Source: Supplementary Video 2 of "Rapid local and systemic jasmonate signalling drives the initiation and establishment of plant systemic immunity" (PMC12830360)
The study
The authors challenge single Arabidopsis leaves with Pseudomonas syringae pv. tomato DC3000 (DC) carrying one of three effector genes, each recognised by a different plant resistance protein (avrRpm1 by RPM1, avrRpt2 by RPS2, avrRps4 by RPS4), and study local immune responses and the signals that reach untreated leaves.

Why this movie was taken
It is a non-destructive readout of the local response in challenged leaves. The plant is wild-type Col-0. The signal is biophotons, very weak light from the tissue itself, which the authors attribute to chloroplast lipid peroxidation and associate with the start of hypersensitive cell death. One rosette is seen in a dark box; labels beside six leaves give the strain, two leaves per strain. Each image collects photons for 20 min. Monochrome images are false-coloured by intensity (bar 400 to 550, blue low, white high; units not stated). The printed clock runs from 00:00 to 22:00, apparently hours:minutes; whether zero is exactly the time of inoculation is not stated. No length scale is given.

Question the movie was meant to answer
Do challenged leaves emit biophotons, when and where, and does this differ between the strains?

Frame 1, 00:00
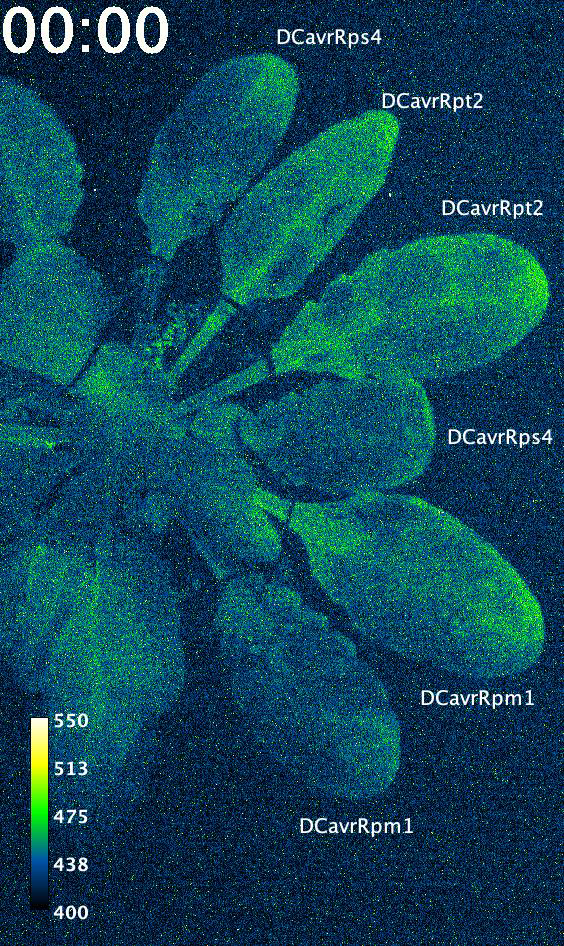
This is an Arabidopsis rosette whose mesophyll cells carry intracellular immune receptors. DC3000 grows in the spaces between these cells and injects effectors into them. From other work, RPM1 and RPS2 both monitor the host protein RIN4, which AvrRpm1 causes to be modified and AvrRpt2 cleaves. RPS4, working with RRS1, detects AvrRps4 and signals through EDS1. Activated receptors drive calcium influx and oxidative bursts, and often hypersensitive death, which confines the pathogen. As chloroplast lipids peroxidise, they yield excited products that emit the faint light collected here. The experiment therefore asks whether the three recognition routes bring leaves to that stage, and at different times.

At clock 00:00 no leaf shows a strong, strain-specific response. A weak glow comes from the whole rosette, including unlabelled leaves, petioles and the centre, so recognition alone cannot explain it. It is probably mostly delayed chlorophyll luminescence left from earlier illumination, plus basal oxidative metabolism. Both AvrRpt2 leaves and one AvrRpm1 leaf are somewhat brighter, especially toward tips and margins, but the other AvrRpm1 leaf is dim, so strain does not account for the pattern. Leaf age, prior light exposure or handling during inoculation could explain it; one frame cannot separate these.

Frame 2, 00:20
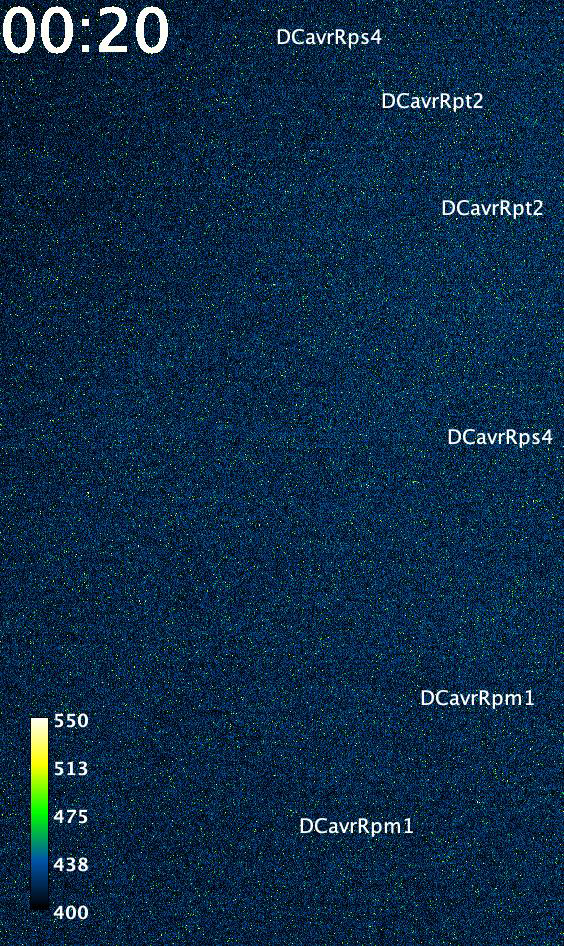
The whole rosette has gone dark by 00:20, challenged and unlabelled leaves alike, so no leaf outline stands out from camera noise. A loss this fast and uniform fits chlorophyll delayed luminescence: after earlier illumination, charges stored in photosystem II recombine, briefly re-excite chlorophyll, and run down within minutes of darkness. Stray light during the first exposure could also explain it.

This corrects the earlier note: basal oxidative metabolism cannot have contributed much to the first glow, because it should persist in the dark, and here it lies below detection. The extra brightness of the AvrRpt2 leaves and one AvrRpm1 leaf was therefore probably not an early immune response.

The silence means that no strain is yet driving detectable lipid peroxidation. It does not show that recognition is absent: effector delivery, RIN4 modification or calcium influx could be under way without producing this light. The dark rosette now gives a clean baseline for any later emission.

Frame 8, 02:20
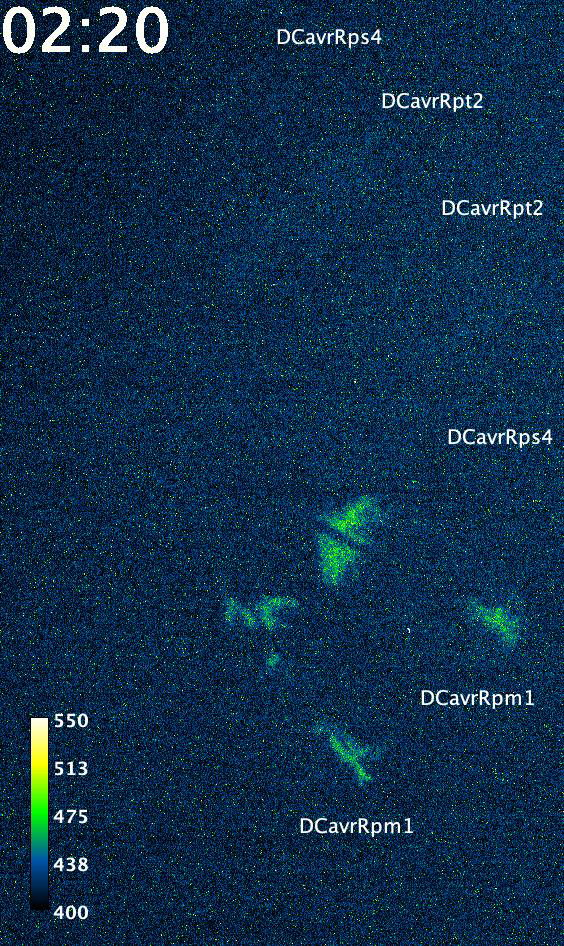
The AvrRpm1 leaves are the first to reach strong photon-producing oxidation. Patches emerge faintly at 02:00 and brighten by 02:20 in both AvrRpm1 leaves: each blade lights near its base and toward its tip, with the base detectable first. A dark line splitting one basal patch is probably the midrib, which fits a mesophyll source.

This sharp rise probably means that RPM1 activation, through modified RIN4, and the resulting calcium and oxidative signalling have pushed chloroplast lipids into peroxidation. Immediate injury from inoculation would not readily explain such a delay. The dark mid-blades may have received fewer bacteria, or may simply lag; both are guesses.

Before these patches, from about 01:20, the broader AvrRpm1 blade and one AvrRpt2 blade began a very weak, diffuse glow, at least ten times fainter than the patches. The AvrRpt2 glow lies along the blade and is strongest near 02:00. Neither AvrRps4 leaf nor the unlabelled leaves share it clearly, so it is probably early oxidative metabolism in those challenged blades; low-level RPS2 signalling or uneven injury could each explain it. In other work on Col-0, AvrRpm1 tissue starts leaking ions after 2 to 3 h and AvrRpt2 tissue only after about 8 h (PMC4699783). Light here suggests death is starting, but does not show that cells have died.

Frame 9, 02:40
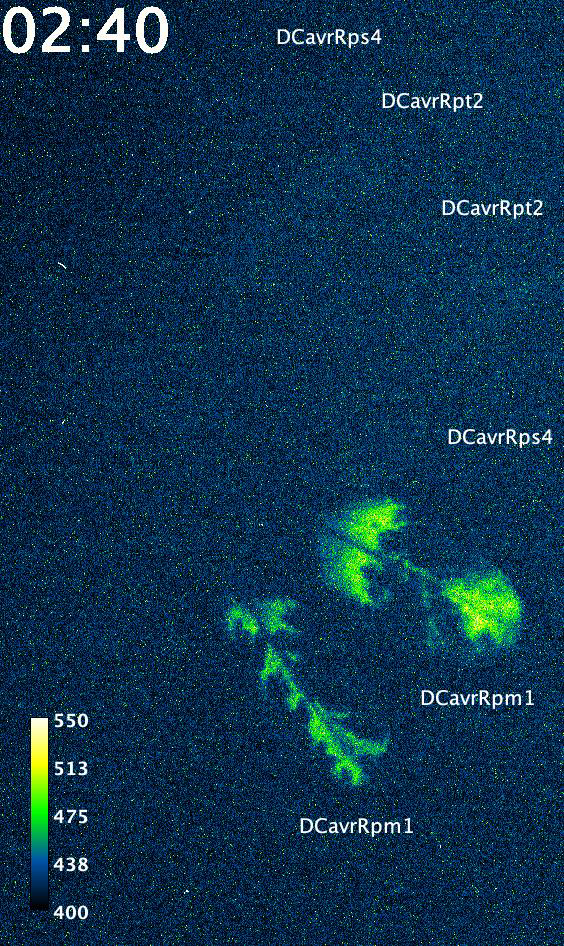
RPM1-driven oxidation is now advancing through both AvrRpm1 leaves. In one, the distal patch has broadened and brightened across much of the outer blade, while the brightest part of the basal patch has shifted toward mid-blade, leaving dimmer tissue behind. Each region therefore probably peroxidises its lipids in a burst that fades as substrate or oxidants run down. This could be a signal relayed between cells, or cells reaching threshold at different times after uneven bacterial delivery.

Thin, branched emission now links base to tip in both leaves, apparently along the midrib and side veins. Cells flanking veins may respond sooner, through vein-borne calcium or oxidative signals or more local inoculum; these are guesses. The vein-like pattern qualifies the earlier mesophyll reading, since bundle-sheath or other vein-associated cells could contribute. Some mid-blade tissue was evidently lagging, though areas between the branches remain dark.

One AvrRpt2 leaf keeps its very weak glow, less than a tenth as strong, and the other AvrRpt2 leaf and the AvrRps4 leaves show no clear emission. Bursting is therefore so far specific to AvrRpm1.

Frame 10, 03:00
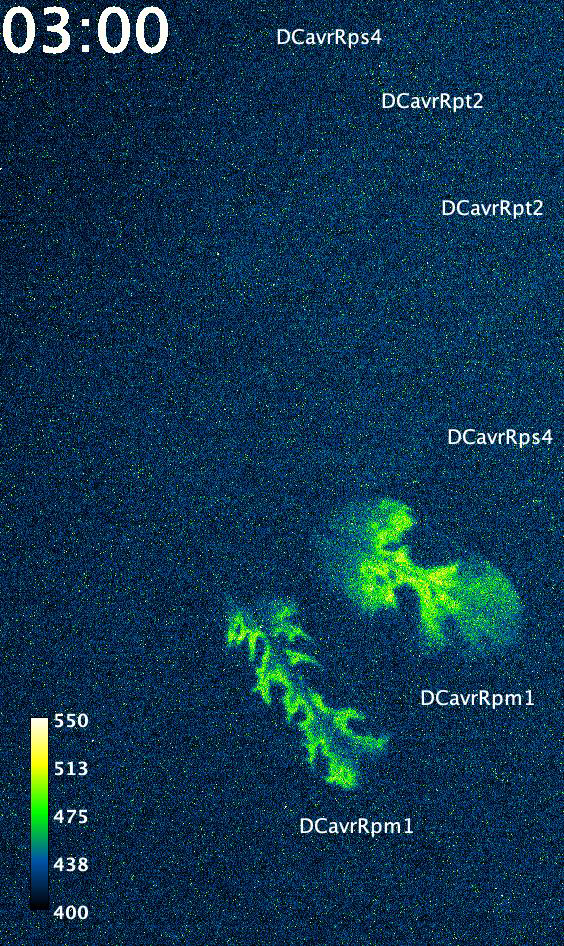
RPM1-driven oxidation now moves through both AvrRpm1 leaves as a narrow, travelling zone. In the broader leaf, the tip patch that was brightest at 02:40 has dropped to a dim glow, while strong emission has converged on the mid-blade from both tip and base and joined around the midrib. Lateral mid-blade pockets remain dark. In the other leaf, the emission along the midrib has partly split into two branched rows with dimmer tissue between them, so peroxidation appears to be spreading from veins into the neighbouring blade.

This strengthens the view that each region produces a short burst, most intense for roughly two or three exposures. Fading probably reflects exhausted lipid substrate or oxidant, though it does not prove cell death. The outward spread also makes vein-associated cells unlikely as the only source and favours mesophyll. A cell-to-cell relay fits this continuity, but graded bacterial delivery could impose the same order.

One AvrRpt2 leaf still has only its very weak glow, and the AvrRps4 leaves show no clear emission.

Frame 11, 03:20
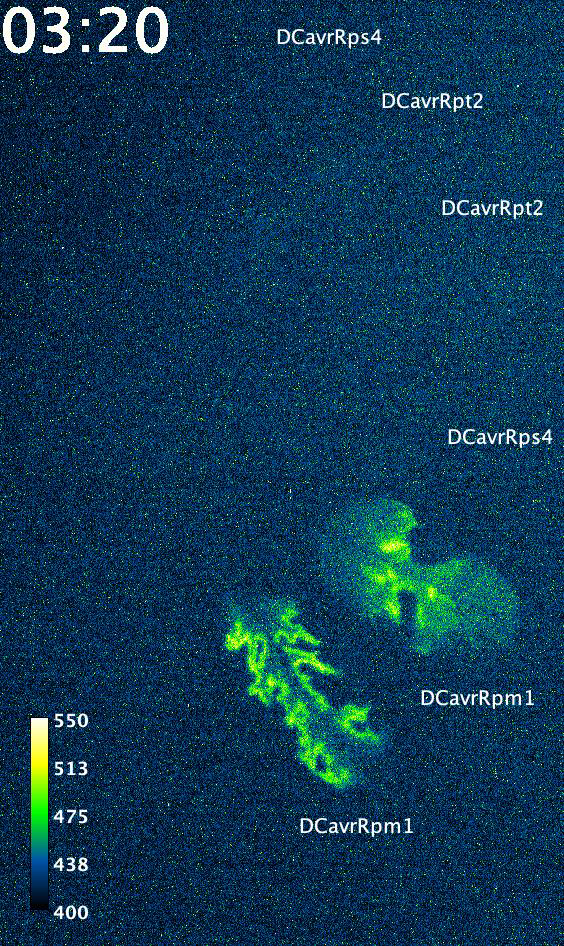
RPM1-driven oxidation is finishing across much of the broader AvrRpm1 leaf while it still sweeps through the other. In the broader leaf, tissue that was strong at 03:00 has sunk to a dim glow, and the brightest spots now include small pockets that had lagged: a gap on one side of the blade and a dark island beside the midrib. These cells were therefore able to respond but reached lipid peroxidation later. A lateral pocket next to the midrib remains dark.

In the other leaf, the two rows have moved further apart, leaving dim, probably spent tissue between them, and loops now enclose dark islands. One such island near the base has filled in, so fronts can close inward on unfired cells. Some branches are thus probably edges between spent and unfired mesophyll, and the earlier vein-tracing interpretation needs tempering. Cell-to-cell relay fits this well, but patchy bacterial dose remains possible.

One AvrRpt2 leaf keeps its very weak glow; the AvrRps4 leaves lack clear emission.

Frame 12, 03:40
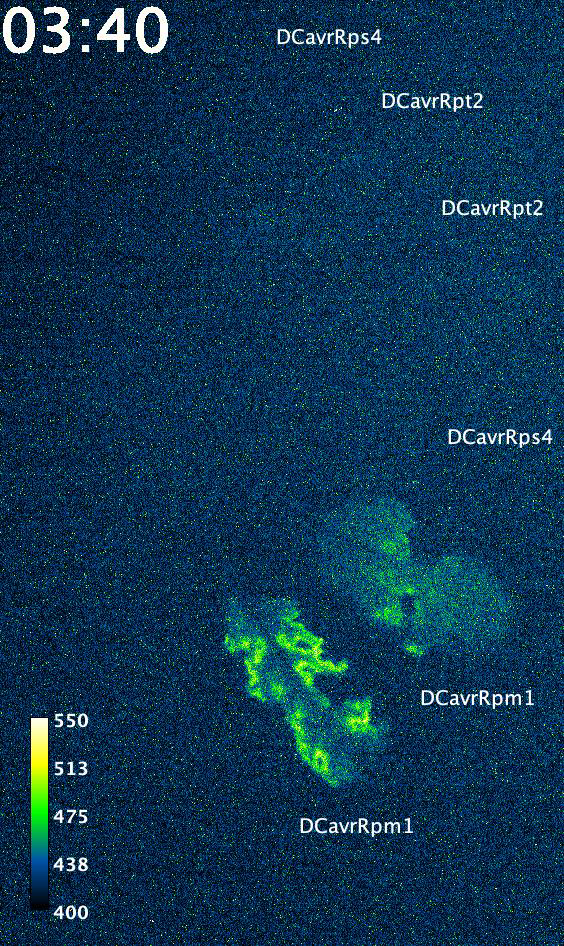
RPM1-driven oxidation has largely passed its peak in the broader AvrRpm1 leaf and is closing in on the unfired tissue of the other. In the broader leaf, the late-firing pockets have dropped within one exposure to the dim glow of their neighbours. The dark pocket beside the midrib has shrunk to a small island, and a small marginal spot still burns.

In the other leaf, the outer rows have shifted slightly outward as central tissue dims. A closed loop and an open hook have filled in, and adjacent branches have partly merged. This inward filling further supports fronts entering unfired mesophyll, though patchy dose remains possible.

Spent tissue keeps a dim, fairly even glow rather than going dark: the broader leaf's tip has done so since 03:00. This qualifies the earlier exhaustion idea. Emission seems to have a short burst and a slower tail, probably continued breakdown of accumulated lipid peroxides. The remaining dark island may hold uninfiltrated or damaged cells.

One AvrRpt2 leaf keeps its very weak glow; the AvrRps4 leaves show no clear emission.

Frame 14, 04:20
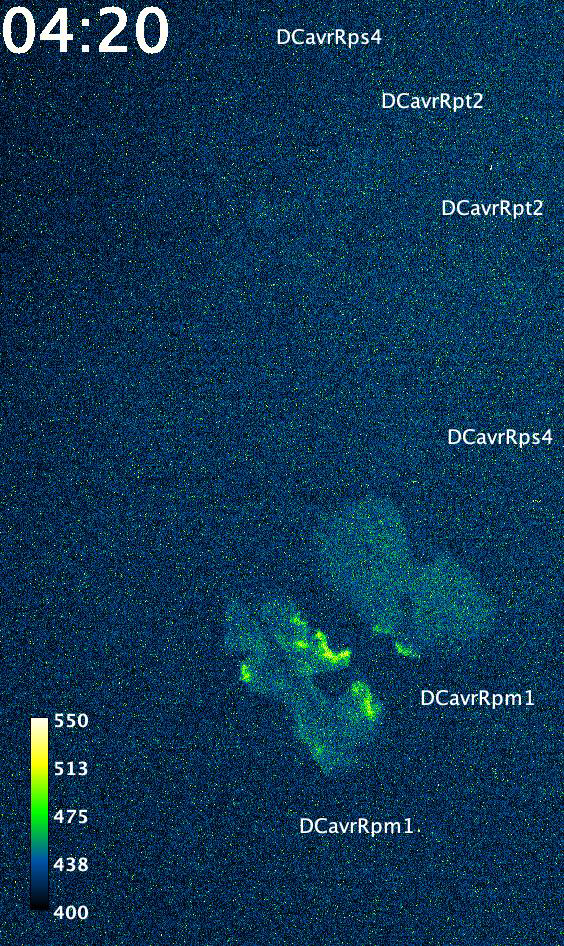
RPM1-driven oxidation is now nearly spent in much of both AvrRpm1 leaves. In the narrower leaf, the inner rows and the tip loop, which filled in and then faded, have sunk to the dim tail glow. Strong emission survives mainly toward the blade edges: a hook reaching outward, a lateral strip and a small opposite spot. The hook and strip flank a notch that is still dark, probably unfired or uninfiltrated tissue.

The broader leaf is almost uniformly dim. Its marginal spot still burns, so some edge cells fire late or a front crawls there; burst length is less uniform than I suggested. The island beside the midrib is now only faintly darker than its surroundings, which weakens the idea that it was inert.

The glowing length of both blades has shortened since about 03:00, by roughly a sixth in the broader leaf, which looks more pointed, and a tenth in the narrower. The far edge still glows well above background, so fading alone does not explain this. Cells losing turgor as membranes fail could curl the blades, but other leaf movement could contribute. One AvrRpt2 leaf keeps its very weak glow; the AvrRps4 leaves remain without clear emission.

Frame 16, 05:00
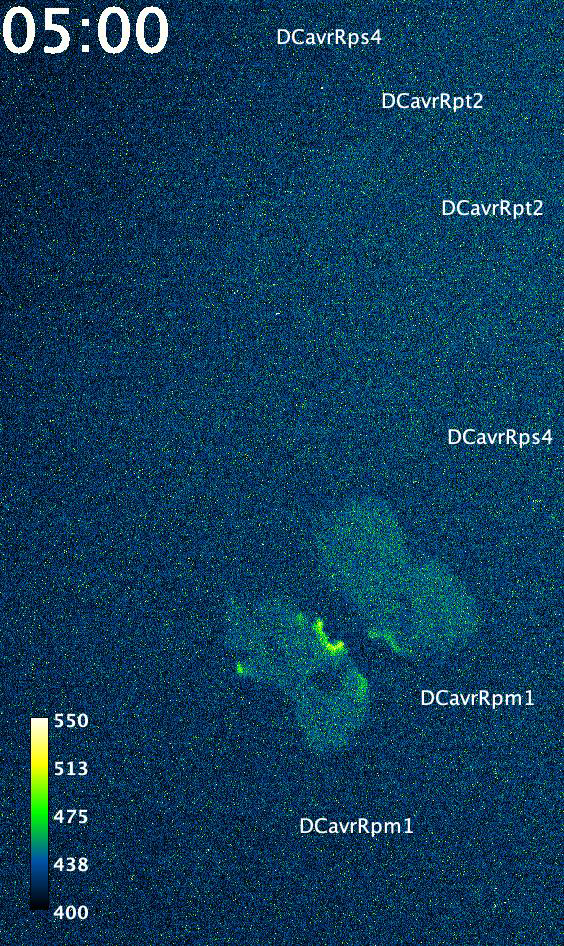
RPM1-driven oxidation is now confined to a few edge zones, while the rest of both AvrRpm1 blades keeps the dim tail glow. In the narrower leaf, the inner spots have faded, and the lateral strip and opposite spot have weakened. The hook has thinned but stays bright almost in place, so these cells have sustained peroxidation for at least three exposures. That is longer than most mid-blade bursts; perhaps a front has stalled at the margin, or curled tissue presents a thicker emitting layer.

The notch has become a dark island enclosed by dim tissue. Its outer side may have fired weakly, or the margins may have drawn together. In the broader leaf, the marginal spots now form one faint line.

The far ends of both blades have drawn in further, to about four fifths of their first glowing length. This favours real leaf movement over simple fading and fits turgor loss as cells fail, though petiole movement could contribute. One AvrRpt2 leaf keeps its very weak glow; the AvrRps4 leaves show no clear emission.

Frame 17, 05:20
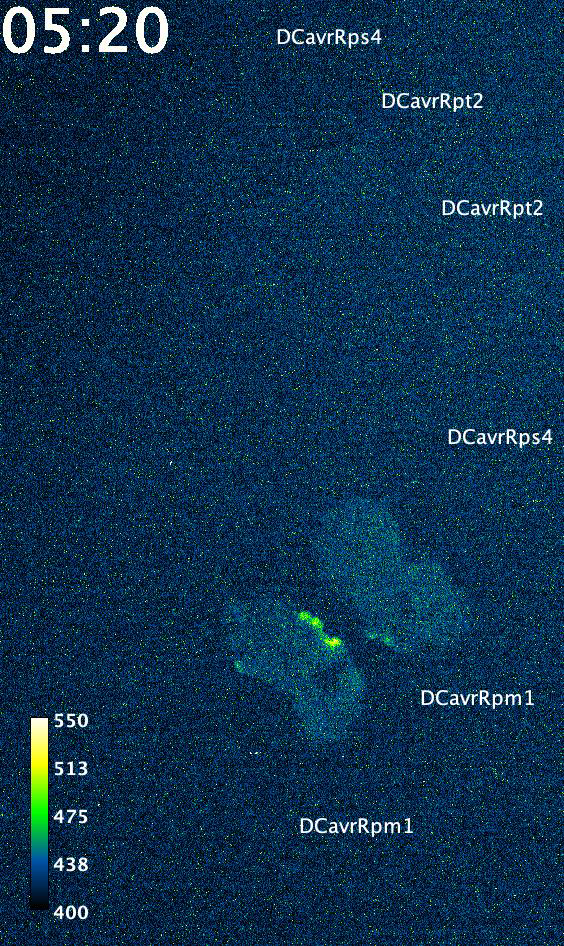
Peroxidation driven by RPM1 is still reaching a few late cells at one margin of the narrower AvrRpm1 leaf, while the rest of both blades winds down. The hook's bend has flattened outward, slightly more than neighbouring tissue has shifted, and a faint spot beyond one end has brightened and joined it, making a beaded line. The front is therefore probably creeping into the last unfired edge cells, which weakens my idea that it had stalled there; curling could contribute to the change in shape.

The lateral strip has fallen to the tail glow, and the opposite spot and the broader leaf's marginal line have faded. The dim tail itself is weaker in both leaves, beyond the drop in camera background, consistent with peroxide breakdown running down. The enclosed dark island is less distinct, partly because its surroundings dimmed.

The far ends of both blades have again drawn in, consistent with continuing turgor loss. One AvrRpt2 leaf keeps its very weak glow; the AvrRps4 leaves show no clear emission.

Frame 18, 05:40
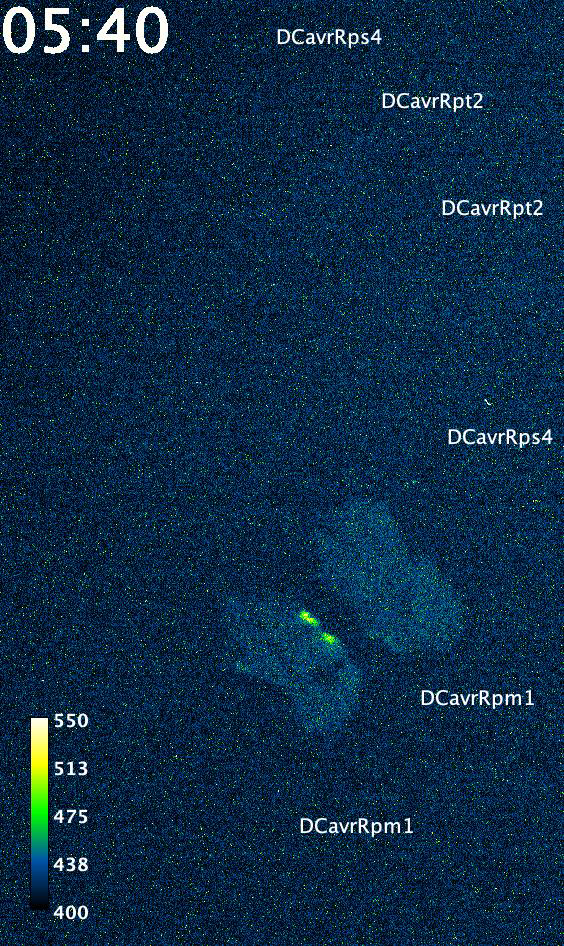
RPM1-driven peroxidation is now strong in only two small clusters of edge cells in the narrower AvrRpm1 leaf. The beaded line has broken. The cluster that joined it late has brightened almost in place, the link between the beads has largely faded, and the older bend has shrunk and dimmed. These margin cells are therefore probably reaching their burst at different times, perhaps because bacterial dose or cell readiness differs locally. The bend's slight shift inward, toward the other cluster, could be tissue movement, so the previous idea of a front creeping outward gains no support here.

The broader leaf's marginal line and the narrower leaf's opposite spot have nearly sunk into the tail glow, which persists across both blades. Both far ends have drawn in a little more, consistent with continuing turgor loss, though this does not prove death.

More than three hours after AvrRpm1 leaves began to burst, neither AvrRpt2 leaf has done so; one only keeps its very weak glow. The AvrRps4 leaves show no clear emission.

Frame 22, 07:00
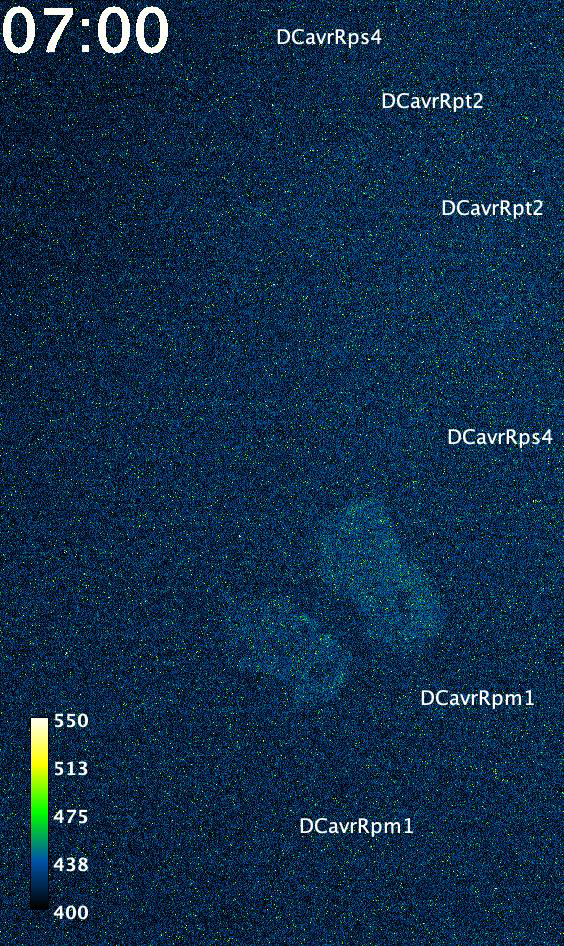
RPM1-driven oxidation has finished its burst phase in both AvrRpm1 leaves. The last two edge clusters of the narrower leaf dimmed together, steeply by 06:00, and had almost merged into the tail glow by 06:40. No new bright zone replaced them, so bursting lasted roughly four hours across these blades, although most patches fired for only 40 to 60 min.

The tail glow has kept declining since 05:40, only slightly in the broader leaf and by about a fifth in spent tissue of the narrower one. Slow breakdown of lipid peroxides probably continues in cells that are dying or already dead, while contraction may concentrate light from a thinner source. The narrower leaf's island remains darker than the ring around it and never visibly burst, which fits uninfiltrated or unresponsive tissue, or a gap between curled margins.

The far ends of both blades have drawn in again, to about two thirds of their first glowing length, consistent with continuing collapse. One AvrRpt2 leaf keeps a very weak glow; the AvrRps4 leaves show no clear emission.

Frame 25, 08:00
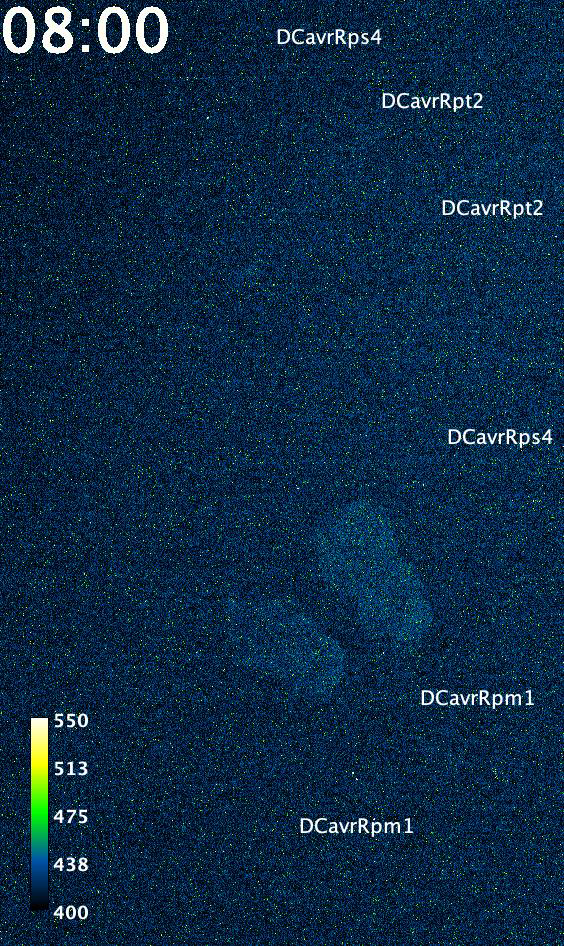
RPM1-challenged tissue is still collapsing while its post-burst glow lingers, with no new oxidative front in either AvrRpm1 leaf. The glow is weaker by 08:00, consistent with slow decay of accumulated lipid peroxides. The broader blade's far end and the outer edges have drawn in a little further, as expected if cells keep losing turgor through failing membranes; the narrower blade's far end has nearly stopped moving.

In the AvrRpm1 blade nearer the lower AvrRps4 leaf, the dark island narrowed to a slit by 07:20 and is indistinct by 08:00. No bright burst accompanied this, so margins curling over a gap or unresponsive patch explain it better than late firing, though fading contrast contributes. This favours the curled-margin reading of such islands.

In the AvrRpt2 leaf that has glowed weakly since about 01:20, the broad glow has sunk close to the noise, and a very faint patch may be appearing at the base of its blade. This could be RPS2-driven oxidation becoming focal, but it is too weak to call yet. AvrRps4 leaves show no clear emission.

